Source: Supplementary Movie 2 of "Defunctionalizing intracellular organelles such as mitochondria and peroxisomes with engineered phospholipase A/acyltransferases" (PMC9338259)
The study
The authors are building a tool to act on chosen organelles in living cells, using phospholipase A/acyltransferases (PLAATs), enzymes that cut membrane phospholipids. The tool uses chemically induced dimerization: the drug rapamycin makes two protein tags, FKBP and FRB, bind each other.

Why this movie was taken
It tests a mutant of full-length human PLAAT3 ("FL-LD", lipase-dead, C113S) that lacks catalytic activity, for comparison with the active enzyme. A COS-7 cell expresses mCherry-FKBP-PLAAT3-FL-LD (red, the mutant enzyme) and CFP-FRB-MoA (cyan, anchored in the mitochondrial outer membrane). Panels from left to right: red, cyan, merge. Live fluorescence imaging; 100 nM rapamycin is added at about 5 min (the sign before the number is lost in the description file). The printed clock runs from 0.5 to 69.0 min over 69 frames, so about 1 min apart. Scale bar 10 µm.

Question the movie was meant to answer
After rapamycin, where is the mutant enzyme over time, and does the shape of the mitochondria change or stay the same?

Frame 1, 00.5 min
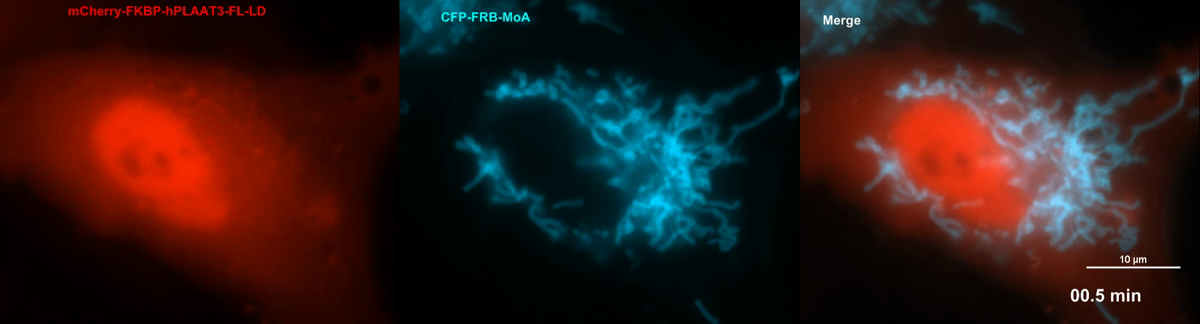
This COS-7 cell carries a two-part recruitment system. CFP-FRB-MoA sits in the mitochondrial outer membrane with FRB presumably facing the cytosol, where rapamycin can clamp it to FKBP on the mutant PLAAT3. PLAAT enzymes use a catalytic cysteine to cut acyl chains from phospholipids. C113S removes that nucleophile, so the protein should still be delivered to the membrane but not digest its lipids. The experiment therefore asks whether simply crowding this protein onto mitochondria disturbs them, or whether any damage needs catalysis.

The two partners are still apart. The mutant enzyme is spread through the cytosol and is strongest over the nucleus, leaving the nucleoli dark; the thicker cell body there may add to that strength in a widefield-like image. It does not trace the mitochondria, so little or no dimerization has occurred, as expected before rapamycin. A few faint specks in the cytoplasm may be a small membrane-associated pool.

The mitochondria form thin, often branched tubules that curve around the nucleus, crowd on one side of it and reach toward the periphery. A few short pieces and small loops lie close to the nucleus, so some fragments and rings belong to the baseline. This shape probably reflects ordinary fusion, fission and microtubule-based transport.

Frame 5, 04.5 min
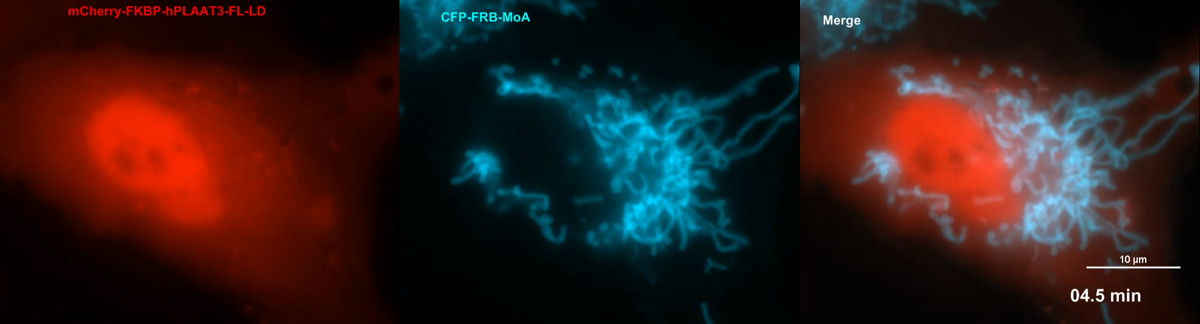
The recruitment system is still idle, so this interval shows how much the mitochondria move without the enzyme on them. The mutant PLAAT3 remains diffuse in cytosol and nucleus with no mitochondrial pattern. Rapamycin dimerization usually shows within a few minutes, so this fits addition at about 5 min on this clock, with no effective drug before then.

The network, meanwhile, is far from static. Tubules at its outer edge bend into hairpins and loops and rearrange from one minute to the next, and slender ones spread toward the periphery. The small group on the far side of the nucleus draws into a tighter knot, while an isolated short rod beside the nucleus barely changes. Motor-driven pulling along microtubules, with some fusion and fission, is the likely cause; at one frame per minute, crossing tubules cannot be told from fused ones. Most mitochondria remain thin tubules, so later looping or a few fragments alone would not indicate an effect of the mutant.

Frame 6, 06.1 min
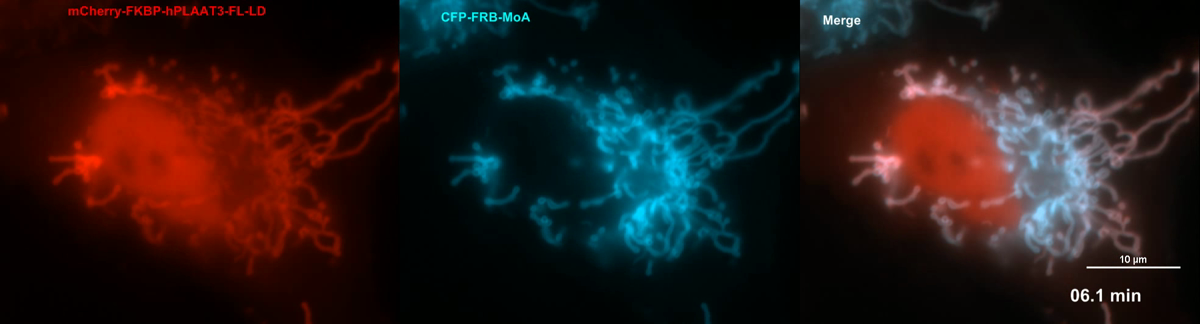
Rapamycin has reached the cell and is clamping the mutant enzyme onto the mitochondria. Within 1.6 min, PLAAT3-LD goes from diffuse to tracing the same tubules as CFP-FRB-MoA, while the surrounding cytosol dims. This supports addition at about 5 min on this clock and shows that C113S leaves recruitment intact.

Capture is incomplete and uneven. The nucleus remains strongly labelled, though dimmer; its pool probably lags because a fusion of roughly 55–60 kDa passes slowly through nuclear pores, and some of the dimming may be lost cytosolic signal above and below it. Peripheral tubules and the small groups beside the nucleus carry more enzyme relative to anchor than the dense mass, perhaps because crowded FRB sites compete for a local supply.

The mitochondria remain thin tubules. The knot on the far side of the nucleus opens into projecting rods, but that resembles the earlier remodelling, and it is too soon to judge any effect of recruitment on shape.

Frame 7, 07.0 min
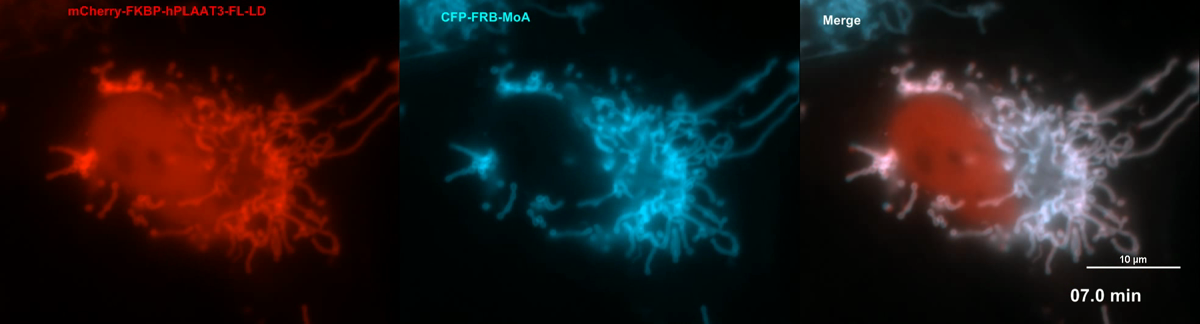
Recruitment is still running, and the dense mitochondrial mass is now catching up. PLAAT3-LD brightens along the perinuclear tubules until they stand out sharply. Relative to anchor, the mass carries roughly 70% as much enzyme as the peripheral tubules, up from about a third at 6.1 min, so it still lags a little. This fits the earlier guess that many crowded FRB sites were sharing a limited local supply, but slower rapamycin access would give the same lag.

The nucleus dims further in the same minute and is now fainter than many mitochondria, though its nucleoli stay dark. As capture keeps free cytosolic enzyme low, nuclear enzyme probably leaks out through the pores and is trapped in turn. Display brightness appears to be reset in each frame, so this fall is relative to the mitochondria and partly reflects their gain; less cytosolic haze above and below the nucleus may add to it.

The mitochondria carry more mutant enzyme yet remain thin and tubular. A curved tubule beside the nucleus straightens, the rods projecting from the far-side knot spread apart, and one peripheral tubule loses its visible link to the mass, all like the remodelling before rapamycin. One more minute cannot exclude a slower effect.

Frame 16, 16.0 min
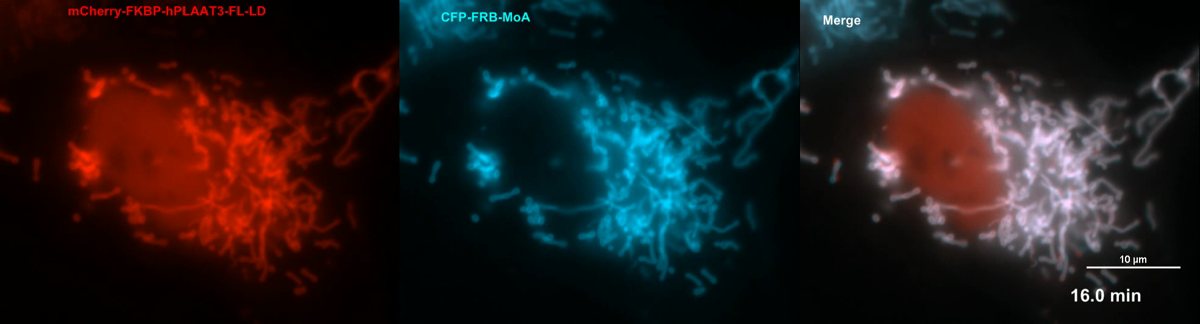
Mutant PLAAT3 stays on the mitochondria while recruitment slows. The dense mass has nearly caught up with the peripheral tubules in enzyme relative to anchor, most of the gain coming by about 8 min. The nucleus now empties more gradually: relative to the mass it loses about a quarter of its signal over these 9 min. Free cytosolic enzyme stays low meanwhile, so mitochondrial FRB sites are probably not full, and slow exit through the nuclear pores is the likelier limit.

The mitochondrial network loosens and spreads. One projecting rod is separate beside the far-side knot by 8 min, a loop at the network's outer edge opens into a hook by about 9 min, and short rods then appear beyond that edge. A second long peripheral tubule loses its visible link to the mass between 12 and 13 min and the last by 16 min, while their outer parts meet in a loop. Fission with outward transport probably produces this, although tubules leaving the focal plane can also look cut.

Somewhat more pieces are separate than before rapamycin, so crowding by inactive protein or light stress could contribute. Most remain slender rods or tubules, without general rounding, swelling or collapse, after about 11 min of recruitment.

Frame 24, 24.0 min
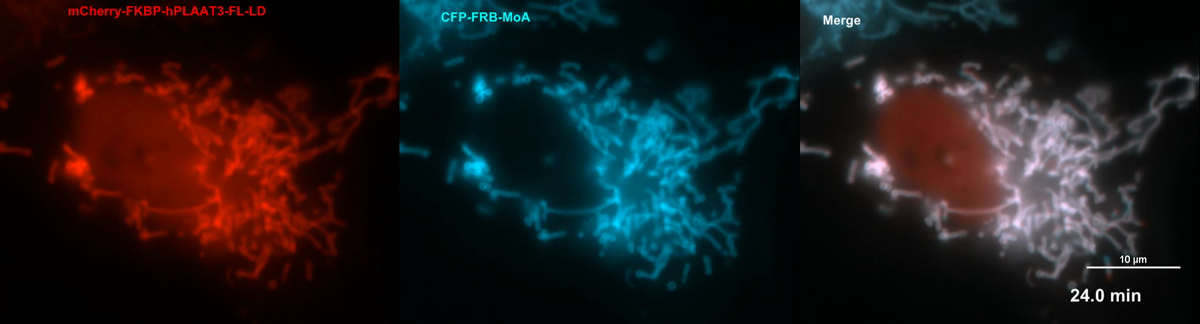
The mitochondria are still dividing and apparently rejoining while coated with mutant PLAAT3, so about 19 min of recruitment has not stopped their normal dynamics. The clearest case is the tubule crossing the lower edge of the nucleus. It separates from the dense mass by 20 min, its free end curls at 21 min, and by 22 min it is continuous with a branch of the mass and stays so at 24 min. Fission followed by fusion is the simplest reading, though end-to-end contact without fusion would look the same.

The long peripheral tubules likewise regain a visible link toward the mass, which weakens the idea of progressive fragmentation. Against this, the tubule along the opposite nuclear edge gives way to shorter pieces, so division continues locally.

Enzyme and anchor still coincide on slender tubules and rods, without general swelling or collapse. The nucleus keeps fading relative to the mitochondria, by roughly a seventh since 16 min. Bleaching should dim mCherry in both places alike, so slow leakage of the remaining nuclear enzyme is the better explanation.

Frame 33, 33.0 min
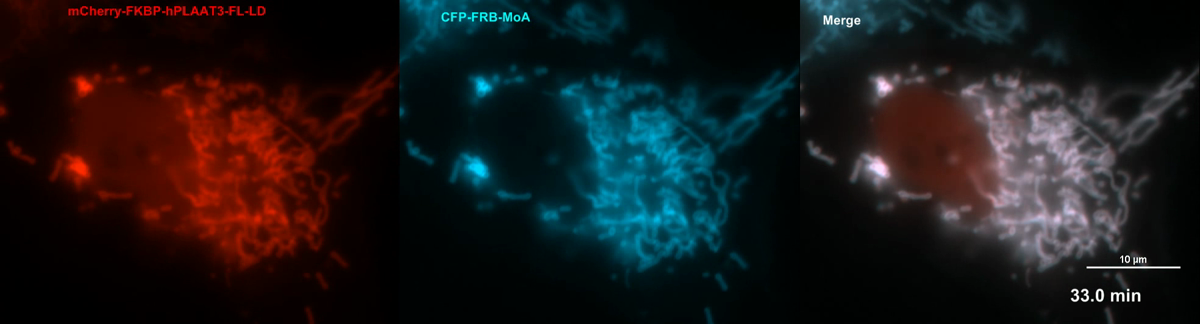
The mitochondria keep breaking and re-forming connections after about 28 min under mutant PLAAT3, so holding inactive enzyme on their surface still does not lock them in one state. The tubule across the lower nuclear edge snaps by 25 min, leaving a short stub. A bridge spans the same gap again at 29–32 min, and by 33 min it has gone, with a free-ended tubule from the mass now lying over the nucleus. Repeated fission and fusion probably explain this, though contact without fusion or movement out of focus remains possible.

Microtubule motors probably drive the wider remodelling: the dense mass spreads and its outer tubules curl, the peripheral tubules straighten into near-parallel strands, and short rods move beyond the edge. A separate rod beside the lower far-side knot makes contact with it by 27–29 min and still projects from it as a bent arm at 33 min.

Enzyme and anchor still coincide on mostly slender tubules, without general fragmentation or swelling; a single bulb about 1 µm wide at the outer edge of the mass at 33 min may be a folded tip. The nuclear pool fades further relative to the mitochondria, which slow exit explains better than bleaching.

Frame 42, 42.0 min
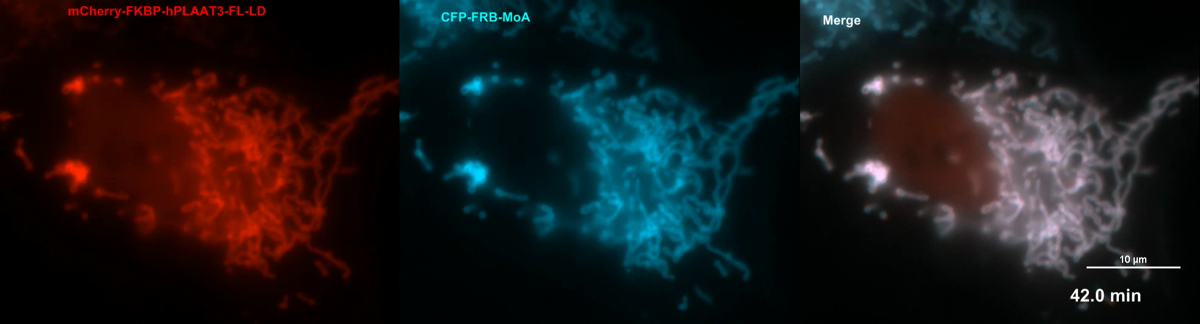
The mitochondria shift toward longer, more connected tubules at the cell's outer side, about 37 min after rapamycin, so the surface-bound mutant PLAAT3 is not driving progressive fragmentation. The tubule bordering the dense mass stretches by 35–37 min and meets the peripheral strands. By 41 min, two long strands run down this edge with cross-links that enclose small gaps, and this mesh persists at 42 min. Lower down, a tubule reaches out from the mass toward a short rod beyond the edge. By 38–39 min they look like one longer process, which ends in a bent tip at 42 min while a second rod stays separate beside it. Motor-driven extension along microtubules followed by fusion is the likely cause, although touching or overlapping tubules would look similar.

Near the nucleus, short pieces and a small curled mitochondrion remain, but such forms were present before rapamycin. Enzyme and anchor still coincide throughout, without general swelling or collapse. Retained recruitment with preserved tubules suggests that occupancy alone does little to shape, but judging catalysis requires the active enzyme for comparison.

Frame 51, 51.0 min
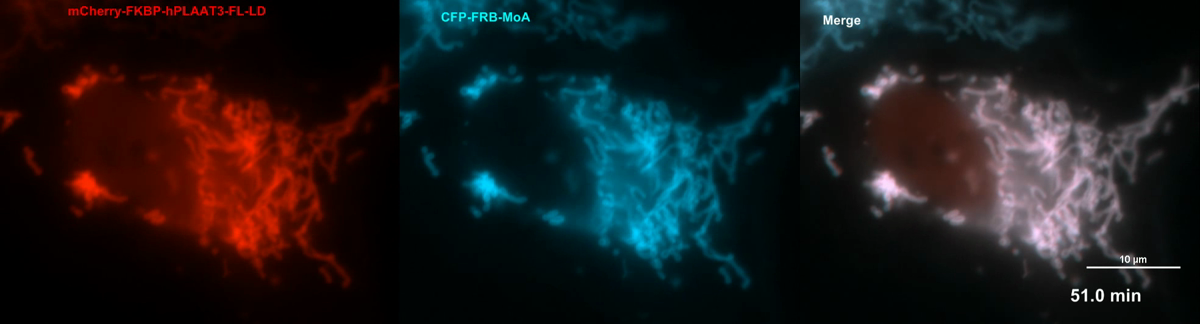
The mitochondria lose some of the connectivity they had gained, so the 42.0 min shift toward longer tubules was a passing state rather than a trend. The cross-linked strands at the cell's outer side are still long at 45–49 min. At 46–47 min one of them sends a thin, straight branch outward, about 5 µm in a minute and nearly 7 µm at its longest, which is mostly withdrawn by 48 min; a motor pulling membrane along a microtubule is the likely cause. At 50 min the outermost strand parts midway. By 51 min its upper half ends freely as a loop, while the inner strand still runs from the peripheral branch to the lower outer tubule. Fission could cause this, as could a tubule leaving focus.

Elsewhere the mitochondria join. A separate rod under the nucleus meets the lower far-side knot by 44–45 min and remains attached as its tail through 51 min. This persistence favours fusion, although stable contact is possible. The curled mitochondrion nearby compacts, while the upper far-side knot loosens into short rods.

PLAAT3-LD and anchor still coincide, and the residual nuclear pool fades slowly relative to the mitochondria. After about 46 min of recruitment, most resolvable mitochondria remain slender and mobile. Haze in the dense mass, probably out-of-focus tubules, limits judgement there.

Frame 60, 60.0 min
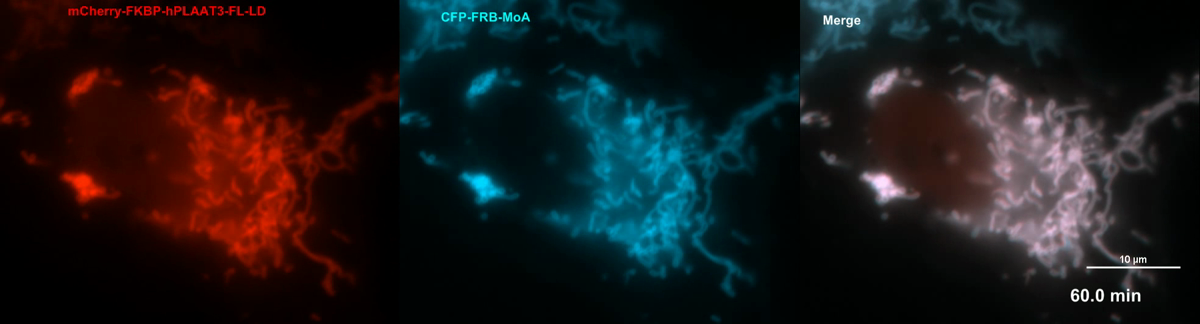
The mitochondria now split into shorter pieces beside the nucleus while staying long at the cell's outer side, so about 55 min after rapamycin there are still opposite local changes under the mutant enzyme. The tubule bordering the nucleus is nearly continuous at 53 min, gives way to a ring and short curled pieces at 54 min, and leaves separate rods by 57–60 min. Fission is the likely cause, although refocusing could hide some links.

Meanwhile the strand joining the peripheral branch to the lower outer tubule never visibly breaks. It runs as two parallel tubules at 53 min and is drawn into one slender tubule, clear of the dense mass, by 58–60 min, probably through motor-driven pulling. Above it, a tubule hanging from the peripheral branch closes into a loop by 59 min. The lower far-side knot's tail shortens after 52 min but stays attached at 60 min, which supports the earlier reading of stable fusion there.

PLAAT3-LD stays matched to the anchor, with only weak nuclear fading. The dense mass contains more short pieces than at 51 min, but the cell as a whole has about as many separate pieces as it had near 30 min. Mild local fragmentation or light stress is possible, but the mitochondria show no general swelling or collapse.

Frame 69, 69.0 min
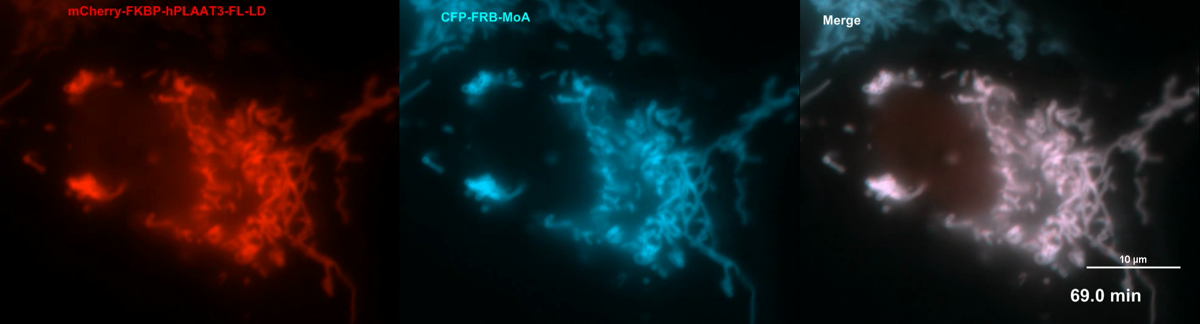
The mitochondria keep extending and reconnecting at the cell's outer side about 64 min after rapamycin, so mutant PLAAT3 has still not locked them into a fragmented state. The lower outer tubule puts out a thin tip by 61 min and keeps it. The slender outer tubule bows back toward the dense mass by 61–65 min, and by 67–69 min crossing strands form an open mesh running from the peripheral branch to the lower outer tubule. Farther out, the loop on the peripheral branch opens into a long hanging strand by 65 min, which looks cut off at 66–67 min and linked again at 68–69 min. Motor-driven sliding, fission and fusion probably cause this, although crossings without fusion or tubules leaving focus would look alike. The lower far-side knot's tail lengthens and curves from 64 min, while the upper one spreads into rods.

Short and curled pieces persist within the mass and beside the nucleus. One rounded body nearly 2 µm across stands at the lower edge of the mass from 66 min; it looked like adjacent folded rods at 65 min, so it is probably a clump rather than a swollen mitochondrion. PLAAT3-LD stays matched to the anchor, with a faint residual nuclear pool.

Overall, this cell shows rapid, lasting recruitment with mobile, mostly slender mitochondria and no general swelling or collapse. Occupancy alone therefore appears insufficient to transform their shape; whether catalysis does requires the active enzyme.

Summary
CFP-FRB-MoA in the mitochondrial outer membrane serves as a dock, and rapamycin clamps FKBP-tagged, lipase-dead PLAAT3 onto it. At 0.5–4.5 min the mutant enzyme is diffuse in cytosol and nucleus, while the mitochondria form branched tubules that already bend, loop and regroup. By 6.1 min the enzyme traces the mitochondria and the cytosol clears. Peripheral mitochondria load first, relative to anchor, and the dense perinuclear mass has largely caught up by about 8 min. Relative to the mass, the nuclear pool drops early and then fades about threefold more between 7 and 69 min, probably through slow exit.

Under this coat the mitochondria keep remodelling. Tubules separate and apparently rejoin (20–33 min), lengthen into a cross-linked outer mesh (41–42 min), partly lose it (50–51 min), break into short pieces beside the nucleus (54–60 min) and form a new outer mesh (67–69 min). Fission, fusion and microtubule transport probably drive these shifts, which run in both directions.

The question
The movie clearly answers the first part: the mutant enzyme moves from cytosol to mitochondria between 4.5 and 6.1 min, the nucleus follows more slowly, and the enzyme still matches the anchor at 69 min (compare 0.5, 7.0 and 69.0 min).

It answers the second part well for large changes. The network rearranges continually, but at 24.0, 51.0 and 69.0 min most resolvable mitochondria remain slender tubules or rods, without general swelling, rounding or collapse. In the companion movie of active PLAAT3, by contrast, recruitment is followed by conversion of the tubules into round, ring-like mitochondria, visible by about 20 min and widespread by 30–45 min on its clock; such rings do not accumulate here. This supports catalysis as the cause, although each condition is shown by one main cell. Other work also finds that replacing the catalytic residues of PLAAT3 abolishes its activity (PMC11989323). Mild shortening is not excluded.

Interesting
First, a neighbouring cell at the upper edge expresses the enzyme only weakly, yet its mitochondria also gain mCherry signal at 6.1 min. Their absence from the mCherry image before rapamycin, when CFP is already bright, argues against CFP bleed-through. Comparing weak and strong expressers, measured for mitochondrial length, could show whether the amount of bound protein matters.

Second, separate pieces and free ends become roughly a third to a half more numerous by about 30 min and then show no further clear rise. Surface crowding, phototoxicity or simple spreading of the network could explain this. My confidence is low, since focus and display scaling matter. Confocal stacks with and without rapamycin, FKBP-mCherry alone, and lower light doses would separate these causes.

Third, the nuclear pool outlasts cytosolic capture by an hour. Display brightness appears to be reset in each frame, but the fall relative to mitochondria is not what uniform bleaching would give, and the cleared cytosol argues against too few free FRB sites. Slow passage through nuclear pores fits best: a fusion of 55–60 kDa lies near the often-cited 40–60 kDa limit for passive diffusion (PMC9437005). Nuclear photobleaching recovery and a version with a nuclear export signal would test this.

